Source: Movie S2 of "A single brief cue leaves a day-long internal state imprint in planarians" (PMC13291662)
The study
The authors give single freshwater planarians (Dugesia japonica, GI clonal line) one brief mechanical cue, then record their spontaneous movement and rest for 120 h in constant darkness by infrared time-lapse imaging (one image every 10 s), without further disturbance, to ask whether and how the cue affects later behaviour.

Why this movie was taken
It documents the method and is not one of the long behavioural recordings. It shows how the cue is given: the animal is gently drawn into a plastic transfer pipette and immediately released. It also contains close-up views of the animal taken immediately before and after the procedure. No fluorescent marker or genetic treatment is mentioned. The movie has text title cards; the first reads "Mechanical cue application". The last frame is a close-up, presumably from the after-cue part, but this is not labelled in that frame. Many frames are repeats. Playback speed, real timing and scale are not given.

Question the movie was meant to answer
How is the mechanical cue applied, and how does the animal's body look before and after it?

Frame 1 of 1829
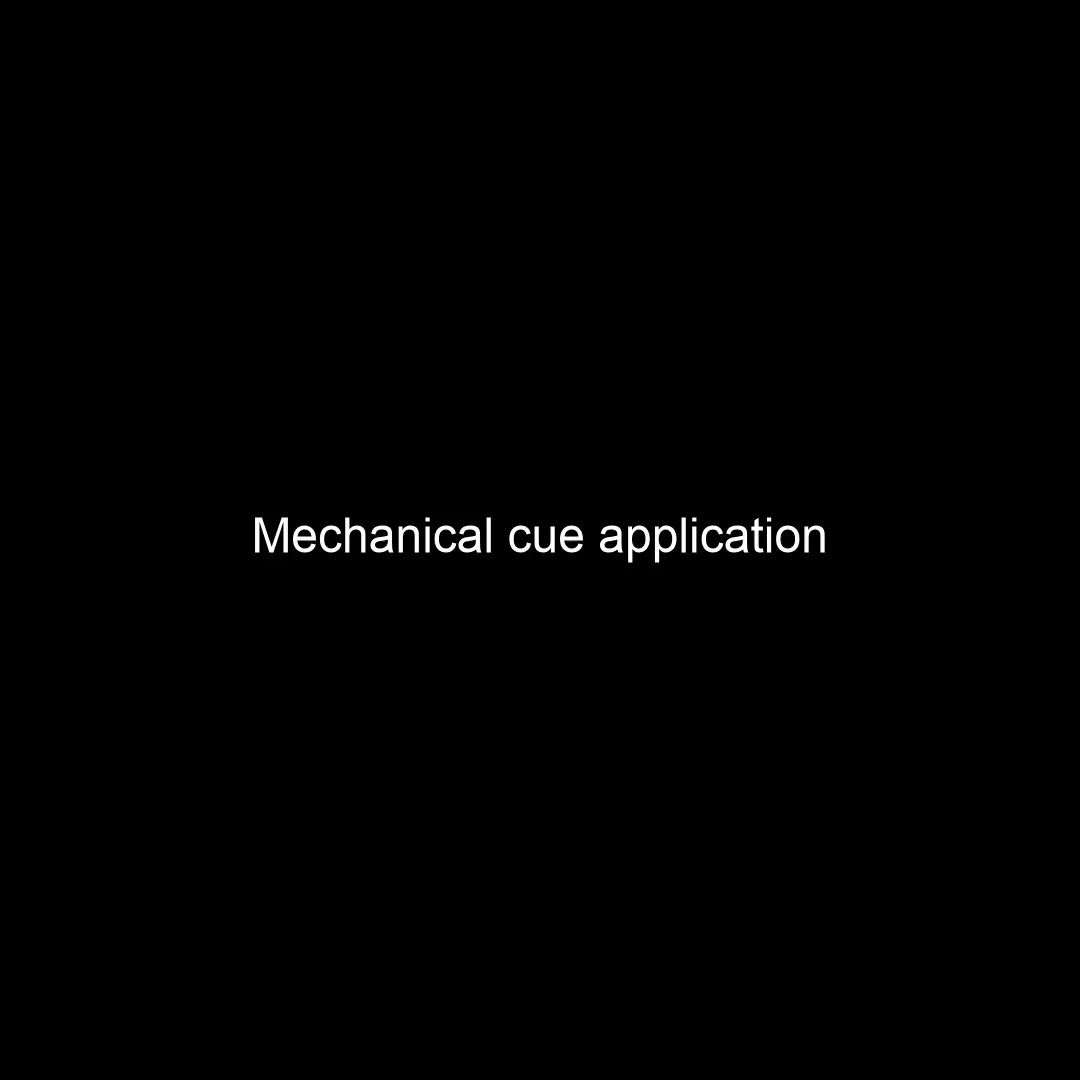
The system is a single planarian, *Dugesia japonica*, a soft, flattened freshwater worm with a two-lobed brain, a pair of ventral nerve cords and a nerve net beneath its ciliated epidermis. From other work, planarians normally glide on beating ventral cilia over secreted mucus, while circular, longitudinal and diagonal muscles in the body wall steer them, shorten them and drive stronger escape movements. They also alternate activity with sleep-like rest. Sensory neurons in and under the epidermis detect touch and water flow, probably through mechanically gated channels, and can trigger contraction or faster locomotion within seconds.

The experiment asks whether one brief mechanical input can alter movement and rest long after such reflexes should have ended. Drawing the worm into a pipette and releasing it would combine flow, shear, contact and confinement, so many receptors over the body are probably excited together. The close-ups before and after matter because a wound would start repair programmes that could themselves change behaviour; they can reveal gross damage, though not subtle cellular injury.

No animal is visible yet: the frame holds only the title "Mechanical cue application", so the worm's posture, activity and integrity before the cue cannot be judged.

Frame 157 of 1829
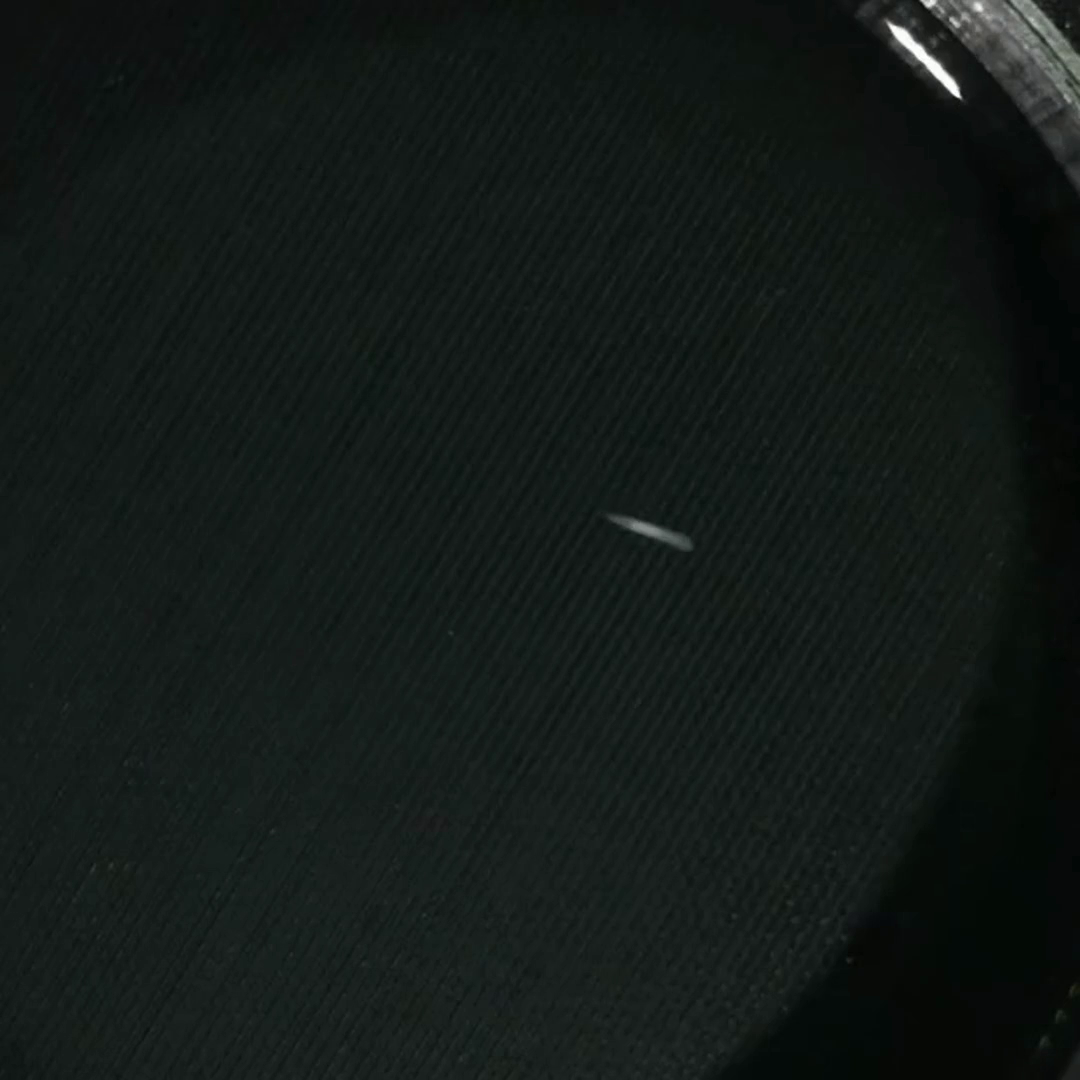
The planarian lies alone on the open floor of its dish, with its body wall extended into a straight, slender shape several times longer than wide. No pipette is in view, so this is probably the worm before the cue, although the frame does not say so. One end tapers to a point and the other is blunter. The blunt end is probably the head, but neither eyes nor auricles can be resolved at this scale.

The extended, unbent body argues against strong contraction of the longitudinal muscles, which in other work shortens a disturbed planarian. It suits ciliary gliding, in which muscle mainly holds the body long and flat while the ventral cilia provide thrust. One still view cannot show whether the worm is moving, however, or distinguish gliding from a pause. The posture gives a baseline: shortening, curling or twisting during the pipette step would indicate a muscular response or passive deformation by flow.

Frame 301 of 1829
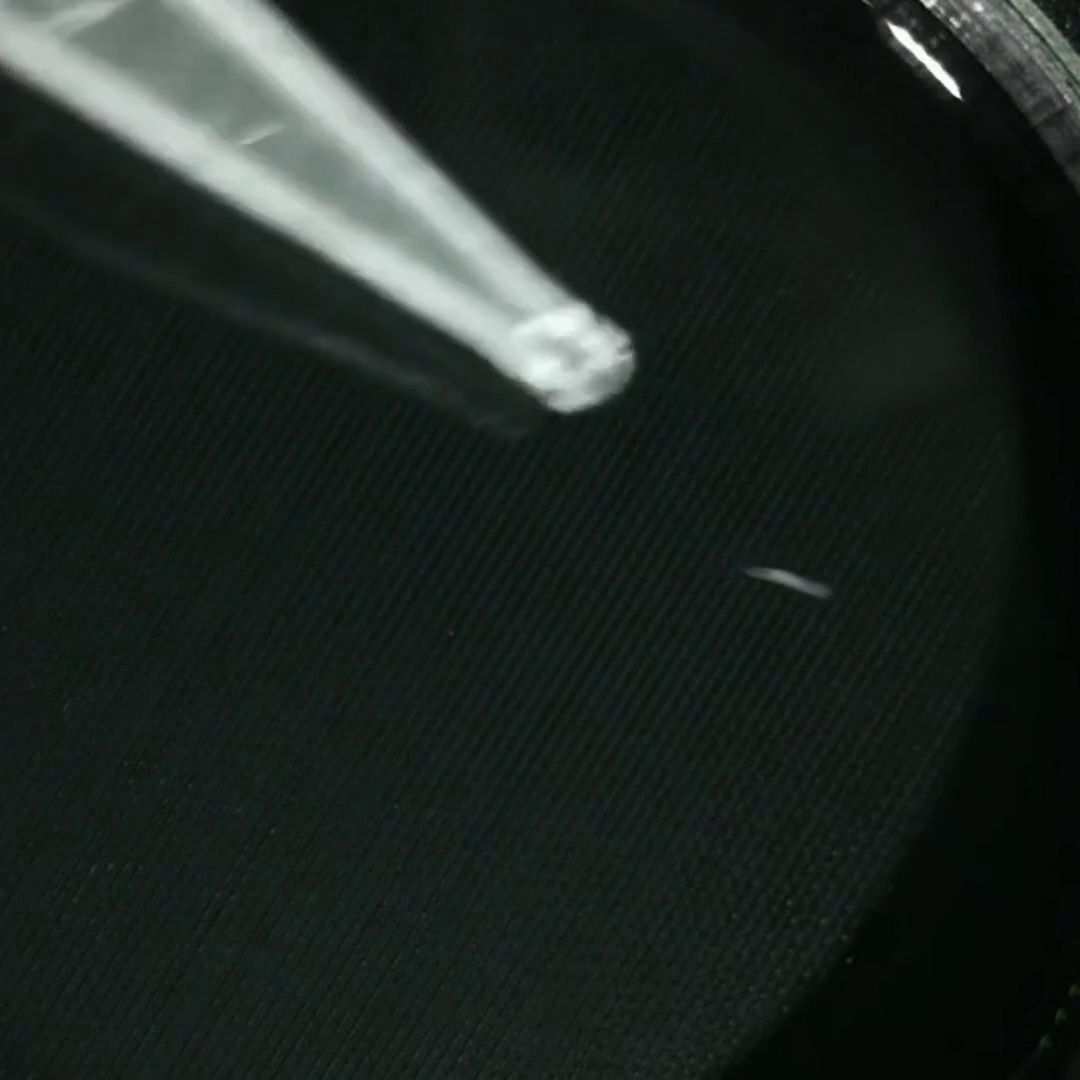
The planarian is gliding, which settles the earlier uncertainty. It advances steadily along its own long axis, blunt end first, and covers about one and a half body lengths with nearly equal steps throughout. The leading position supports the blunt end as the head. Passive drift would be unlikely to keep the body so well aligned with its path.

The body stays long, without the cycles of shortening and stretching that mark muscle-driven escape gaits in other work. The ventral cilia therefore probably provide the thrust, though they cannot be resolved. A slight bend appears in the trunk as it travels, probably from uneven tone in the longitudinal muscles on its two sides.

The pipette arrives only at the end, on the tail side and still clear of the worm. The worm neither shortens, turns sharply nor visibly speeds up, so any water disturbance has not evoked an obvious response. The worm about to receive the cue is thus awake and moving.

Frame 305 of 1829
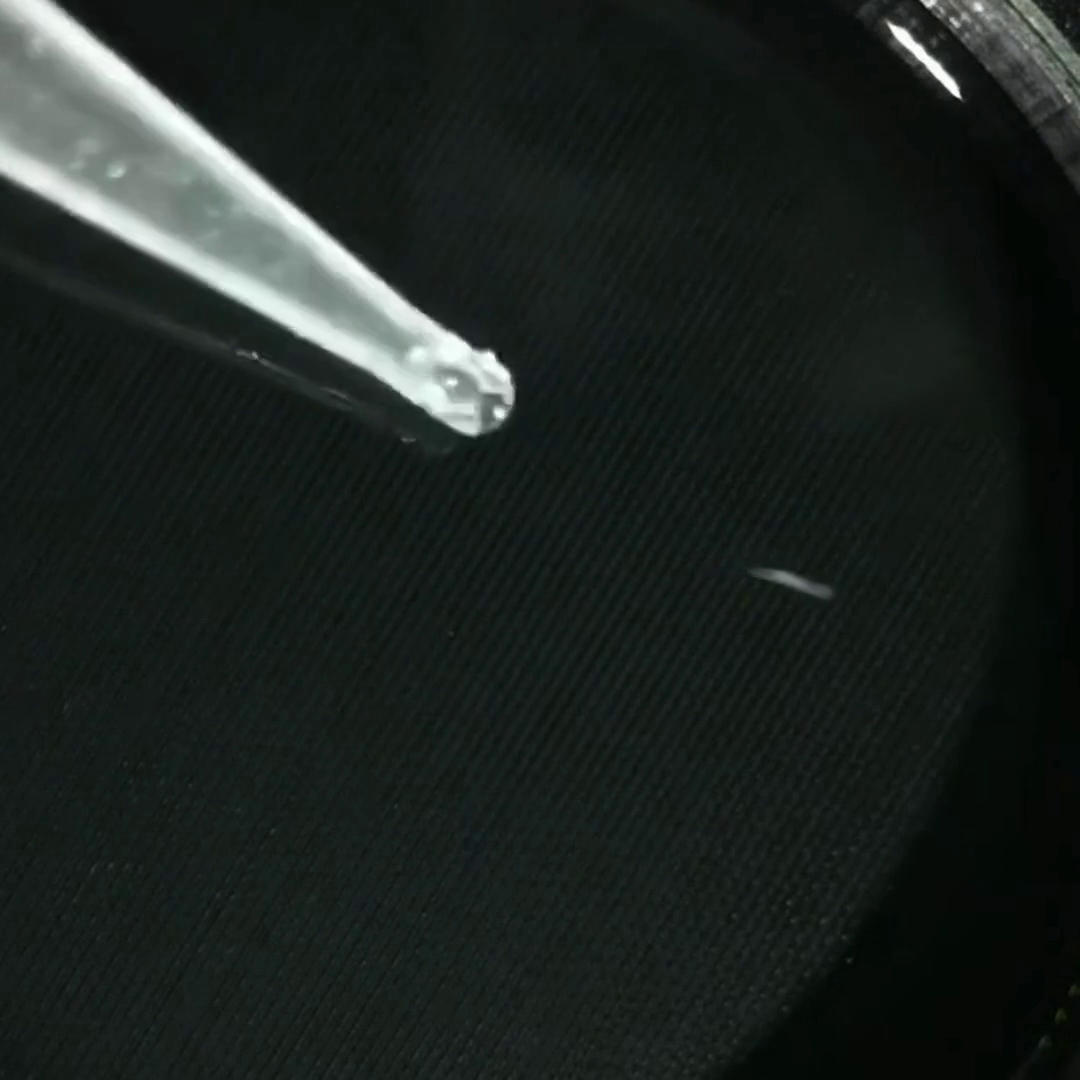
The planarian has not yet received the cue and shows no visible response to the pipette. Its body wall stays extended in the same shallow bend. It edges forward by only about 4% of its length, but that is the same 1% per frame it kept up earlier, so ciliary gliding simply continues.

In the same interval the pipette tip swings by more than one body length, mostly sideways, and its gap to the tail widens from about two and a half to just over three body lengths. No meniscus or ripple surrounds the tip, so it is probably still in air above the dish. The touch- and flow-sensitive neurons in the epidermis therefore have little or nothing to detect, and the longitudinal muscles have no reason to shorten the worm. A shadow or light change from the pipette is the likelier stimulus at this stage, and it too leaves the glide unchanged.

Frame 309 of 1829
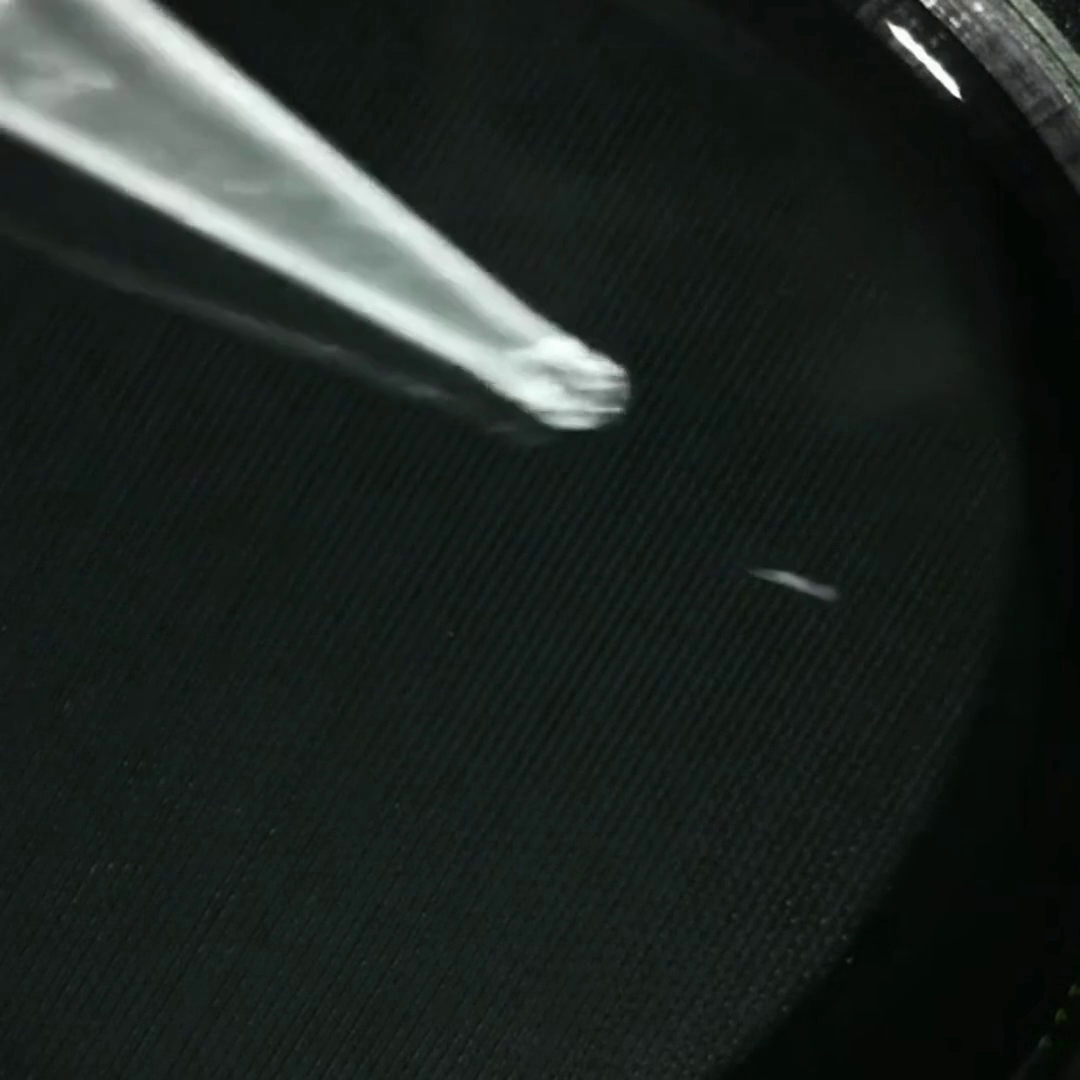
The planarian keeps its trunk extended and shows no escape response, even though the pipette has reversed course and now approaches from the tail side, closing from just over three body lengths to about two and a half. The worm moves forward by another 4% or so of its length, blunt end first along the same line, so its gliding rate has not changed. The longitudinal muscles neither shorten the body nor steepen its shallow bend.

The worm is not drawn toward the pipette opening, and still no meniscus or ripple surrounds the tip, so neither suction nor flow is likely to be acting on the epidermis. The planarian thus still shows its pre-cue behaviour. A later contraction or displacement can be tied more closely to the pipette's entry into the water and the aspiration than to its approach overhead.

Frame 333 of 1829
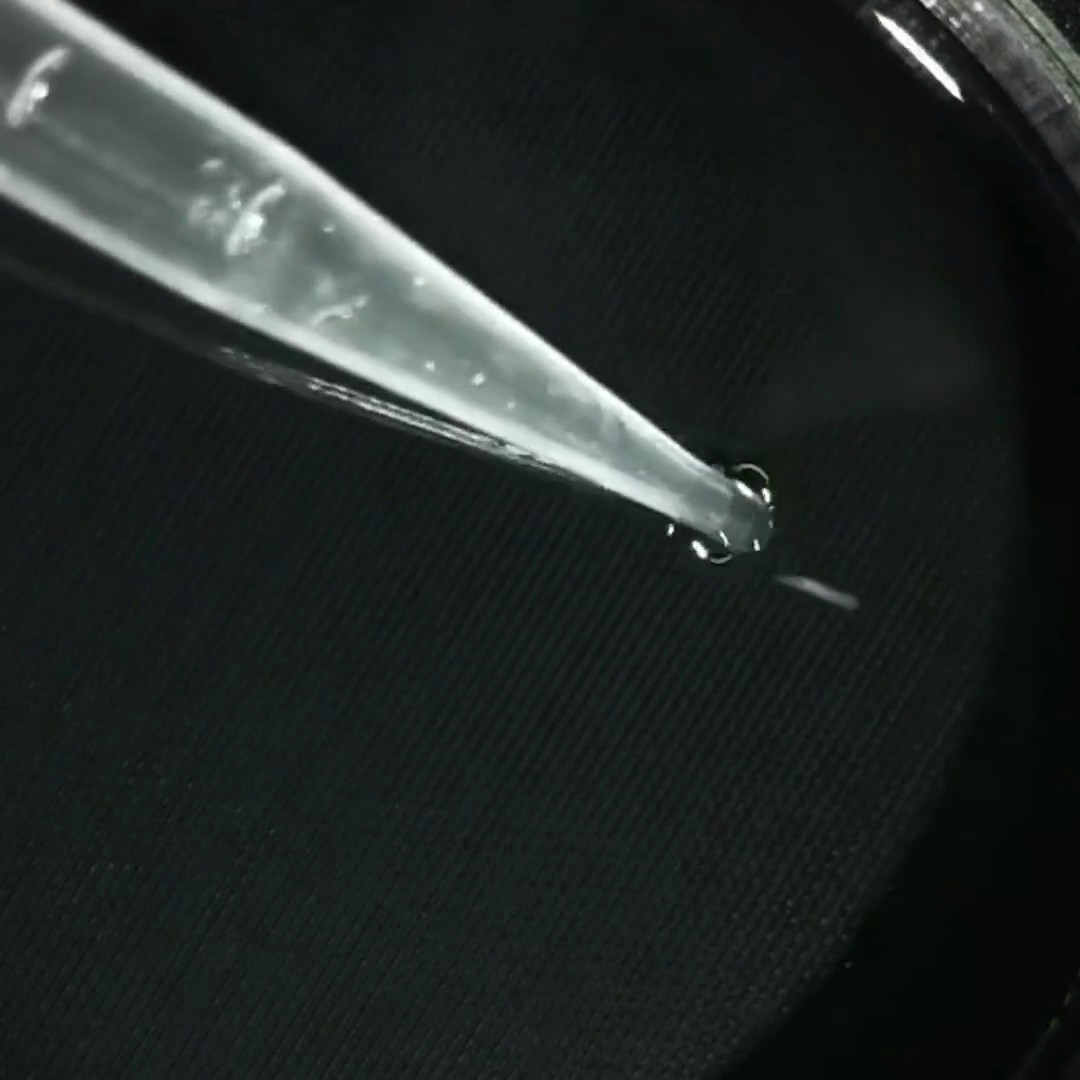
The planarian keeps gliding as the cue closes in, moving about a quarter of a body length blunt end first along its own axis. Its advance stays near 1% of a body length per frame from start to end. The ventral cilia are probably still providing the thrust, because the trunk stays about equally long and shows no shortening wave.

The pipette tip meets the water only late in this interval, when ripples and a bright meniscus appear around it. This entry is probably the first real hydrodynamic stimulus the worm receives.

The tip now sits about half a body length from the tail in this view, yet the worm neither contracts, turns nor changes pace. It is not pulled backward either, so suction has not visibly begun. Only a few frames have passed since entry, too few to exclude a delayed response.

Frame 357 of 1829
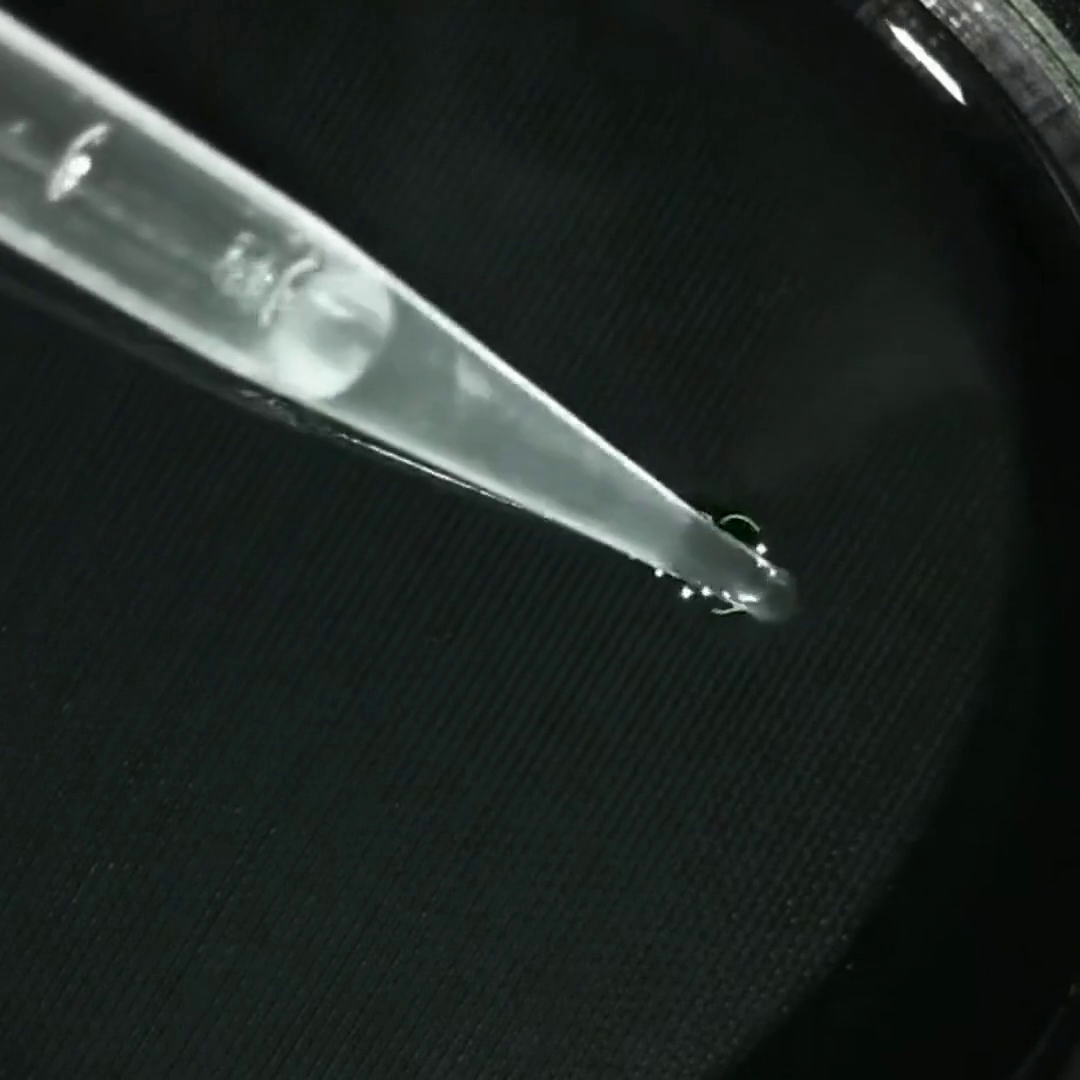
The planarian has now received the core of the cue: suction takes it off the dish floor and into the pipette. As water starts climbing inside the tip, the worm's forward glide stalls. Its head had been gaining about 1% of a body length per frame, but it hardly advances in the last eight frames before capture. Backward drag may be cancelling the ciliary thrust while floor mucus helps hold the worm, or the worm may be halting in response to the flow; the view cannot separate these.

The opening covers the tail while the head end still lies outside, and the rest then vanishes within about four frames, too fast for gliding, so the force is passive drag. The tail lay at the opening, so it probably entered tail first. Shortening just before capture cannot be judged, because the tip hides the tail. In other work on this species, mild mechanical stimulation of the tail region evokes contraction (PMC11879593).

A compact pale patch now lies in the water column below the meniscus. It may be the worm, shortened or seen at an angle, but blur prevents telling contraction from foreshortening. Shear and wall contact inside would probably excite touch-sensitive neurons over much of the body.

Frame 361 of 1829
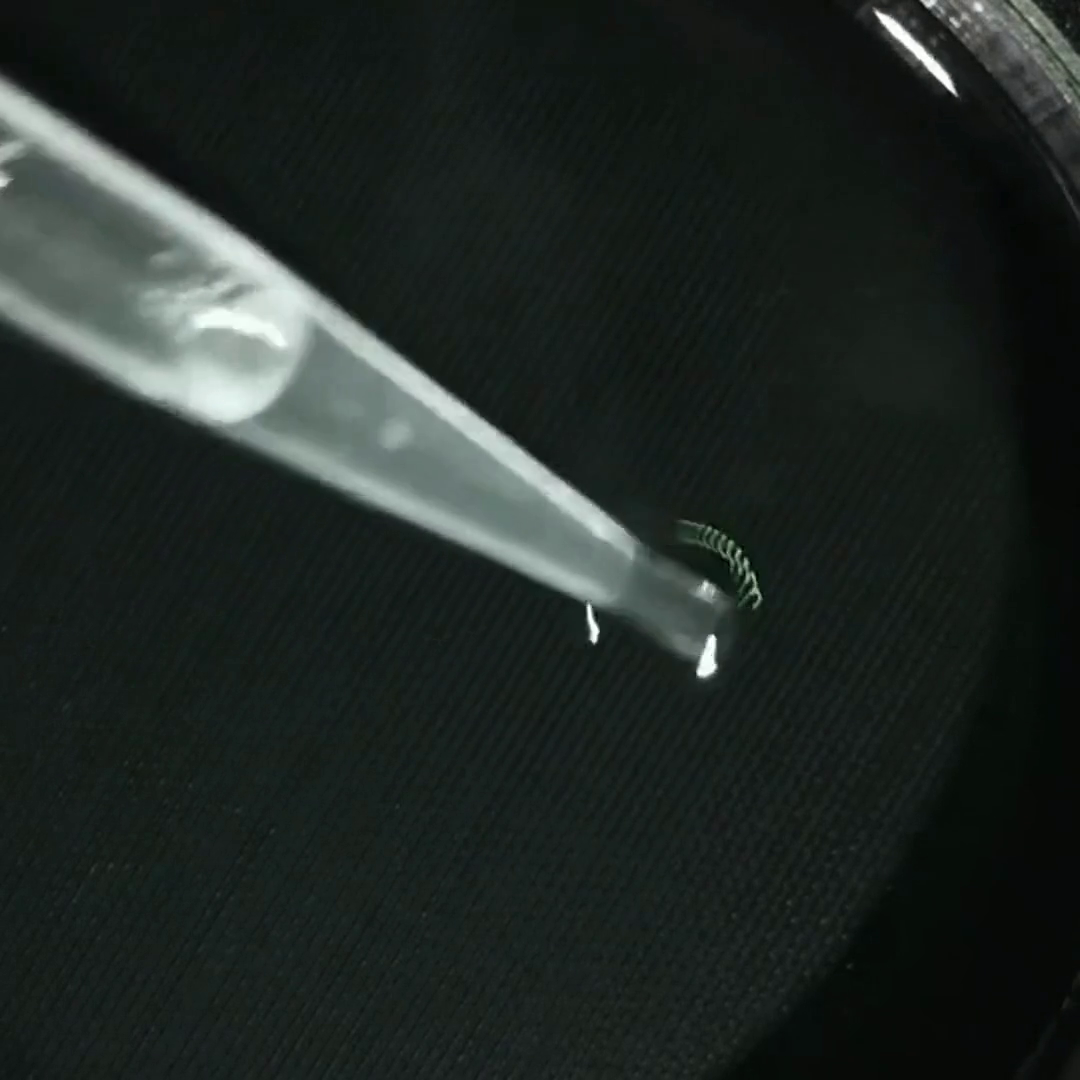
The planarian is now held inside the pipette, in the confined phase of the cue. It has not reappeared on the dish floor, and the compact pale patch in the water column, probably the worm, keeps nearly the same distance from the opening while the whole pipette draws back. The worm is thus being carried with its water, and suction no longer draws it much deeper, although the meniscus may still be rising slightly. Drag on its epidermis has probably fallen from its peak at entry, leaving slower swirling flow and perhaps wall contact to excite its touch-sensitive neurons.

The patch changes from a short wedge to a smaller, rounder spot. Longitudinal muscles shortening the body could produce this, as in other disturbed planarians, but so could the worm tumbling end-on, and blur hides its outline. A reflex contraction is therefore plausible but not shown. Release has not begun, and the body's integrity cannot be judged yet.

